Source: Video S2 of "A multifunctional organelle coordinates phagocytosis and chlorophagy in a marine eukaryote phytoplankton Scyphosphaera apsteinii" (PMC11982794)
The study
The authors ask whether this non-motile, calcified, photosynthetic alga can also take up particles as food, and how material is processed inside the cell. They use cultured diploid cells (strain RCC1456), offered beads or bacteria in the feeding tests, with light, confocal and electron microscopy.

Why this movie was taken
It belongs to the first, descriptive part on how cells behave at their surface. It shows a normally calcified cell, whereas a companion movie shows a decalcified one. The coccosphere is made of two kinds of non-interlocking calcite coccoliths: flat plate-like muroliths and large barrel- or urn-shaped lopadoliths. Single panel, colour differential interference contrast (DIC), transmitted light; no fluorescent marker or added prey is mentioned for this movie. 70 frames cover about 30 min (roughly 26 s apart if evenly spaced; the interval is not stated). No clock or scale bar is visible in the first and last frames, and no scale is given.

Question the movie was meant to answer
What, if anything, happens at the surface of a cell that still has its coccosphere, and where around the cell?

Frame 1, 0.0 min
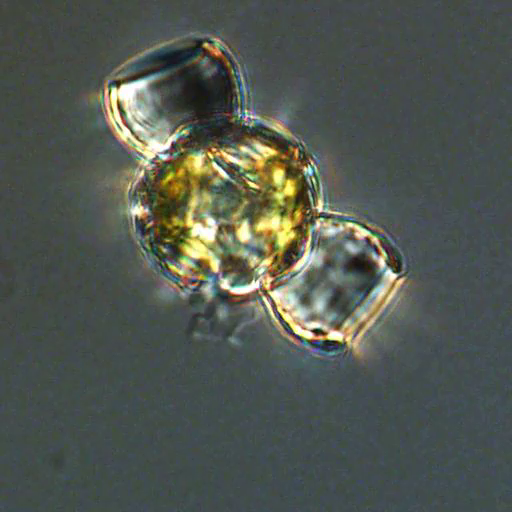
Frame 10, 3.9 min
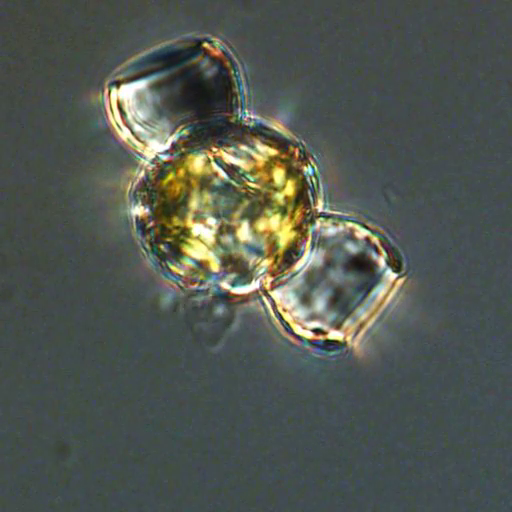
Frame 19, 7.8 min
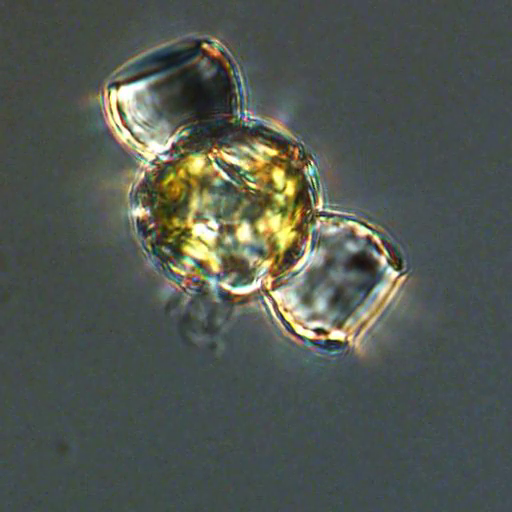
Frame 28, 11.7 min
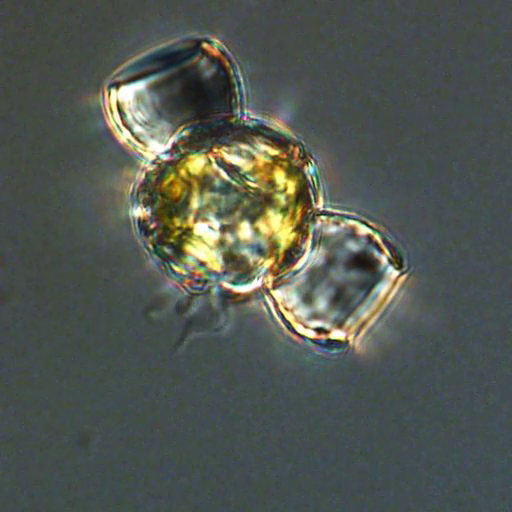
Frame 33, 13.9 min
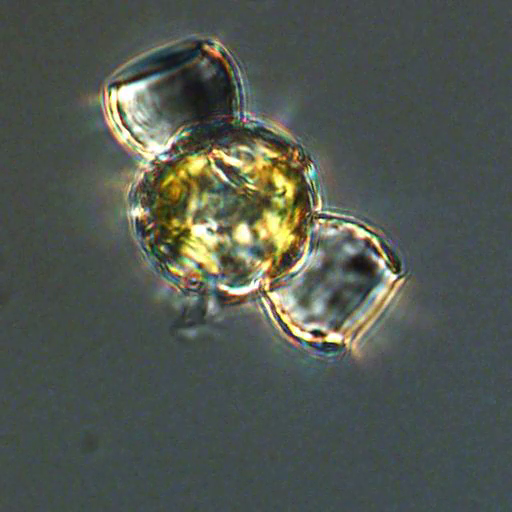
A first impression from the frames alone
Protrusion stays at one fixed zone for 30 min. Seen: every form grows from the same zone, up to about a third of a cell width wide, with no clear second site at either focal level. Inference: either only one gap is wide enough, or the cell has a surface pole where membrane traffic is concentrated, perhaps shared with coccolith secretion. A fixed 'mouth' in a coccolithophore would be notable. Sites well above or below focus would be missed.

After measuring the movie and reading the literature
Shelled alga pushes feelers from one fixed patch
In the one shelled alga filmed for about 30 minutes, all visible restless membrane feelers came from a single patch of the shell's edge; why that patch was used is not known, though a gap between shell plates is the simplest guess.

Scyphosphaera apsteinii is a photosynthetic alga wrapped in calcite plates that can also swallow bacteria-sized particles. To reach prey it must get membrane past the plates. Does it do so from a fixed place?

What is missing comes first. There is one calcified time-lapse of one cell, with no Z-stack, no record of the same cell without its shell and no marker for new coccoliths. The cause therefore cannot be tested here.

What is seen is clear. In this cell (1 of 1), moving membrane was present in one zone of the lower rim in 65 of 65 frames before a focus change, and it persisted afterwards. Its shape changed continually, but its base varied by only 4 px on a cell about 190 px wide, without trend, and spanned 73 px. The rest of the visible rim was mostly near background, and a second in-focus site with a fifth of the contrast would have been found. The rim behind the lopadoliths and the cell's top and bottom were not tested. The zone also holds a separate, out-of-focus left lobe and a right strand, so two or three adjacent openings are possible.

Why one zone? The only comparison is one decalcified cell in Video S1. It usually has lamellipodia on at least two sides: 315 of 390 frames with sites 45 degrees or more apart, but only 133 of 390 if a sector that may contain debris is dropped. Over two hours the active sides move. But in the first two of seven 30-min windows some directions stay active in at least 90% of frames, so holding a place for 30 minutes does not by itself need a shell. TEM sections also show gaps between plates at several places, against the idea that only one gap is wide enough. I still prefer exit through a local opening in a stable shell, at about 55%. An internal pole, unseen sites and ordinary persistence remain open. A link to coccolith secretion has no support here: no coccolith emerges, and no prey is taken in at the zone.

The source paper prints this protrusion as Fig. 1d, says filopodia pass between coccoliths, and its model figure draws one protrusion through one gap. It does not discuss site number or persistence. Its introduction notes posterior-pole feeding in flagellated haptophytes. What is left as new is one measured example of persistence. Ten searches of open titles and abstracts found no paper measuring protrusion sites on a calcified coccolithophore.

Verdict: a real, quantified observation of modest interest; cause undecided.

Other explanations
1) Intrinsic surface pole ('mouth'), perhaps shared with coccolith secretion: about 15%. For: TEM shows asymmetric cells; flagellated haptophytes phagocytose at the posterior pole, as cited by the source; one S1 side stays active through the first windows. Against: S1 usually has more than one site. The secretion link is untested: no coccolith emerges in frames viewed.
2) Limited sampling: more sites above or below focus or behind lopadoliths: about 15%. For: left lobe is out of focus; only two focal levels. Against: clean open rim with tested sensitivity.
3) Ordinary persistence of any protrusion over 30 min, with no shell or pole needed: about 10%. For: the S1 windows above. Against: S1 active sectors are wider and then move.
4) Local contact with glass, damage or a missing coccolith: about 4%. Strands extend and retract throughout, against passive leakage.
5) Foreign amoeboid organism or debris on the shell: about 1%. Strands join the rim and resemble S1 lamellipodia; no membrane label.

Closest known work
Nearest, opened: PMC11982794 (source). Same: this cell and protrusion, exit between coccoliths, and a model figure with one protrusion through one gap. Left as new: only the measured persistence of one zone for 30 min in one cell. Its introduction cites posterior-pole phagocytosis in flagellated haptophytes and posterior pseudopodia in Prymnesium patellifera (Tillmann 1998; Kawachi et al. 1991), read only through this source: a localised feeding surface is a known theme, in motile relatives.
PMC12383271 (opened, keyword passages): bacteria-induced amoeboid phase of haploid Gephyrocapsa huxleyi; no exit through a shell in the passage seen.
PMC11117637 (opened, keywords): its summary reports more phagocytosis in a haploid non-calcified than a diploid calcified G. huxleyi strain; no protrusion site in passages seen.
PMC5684398 (opened, keywords): actin needed for coccolith secretion; no pseudopod site in passages seen.
PMC6175242 (opened, keywords): secretion and coccosphere rearrangement in Coccolithus braarudii; no pseudopodia in passages seen.
PMC10507277 (search result only): Paulinella, shelled amoeba with filose pseudopodia.

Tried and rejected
Drift as the cause of fixity: rejected, base SD 4 px after registration to the coccosphere. A second rim site: per-bin activity and blob search found none beyond edge and halo residues, and the injection test passed. Loss at the second focal level: rejected. My earlier contrast 'naked cell: many, shifting sites; shelled cell: one fixed site' was weakened by a check: in matched 30-min windows S1 holds some sites at first, and its multi-site count falls from 315 to 133 of 390 when the 290-350 degree sector is left out. One lamella can also split into two runs, hence the 45-degree gap rule in a check. S1 angles are measured from the moving cell centroid, so shape change adds apparent movement, and its frame times assume even spacing over about 2 h. First polar map was off-centre; outline bins were used instead.

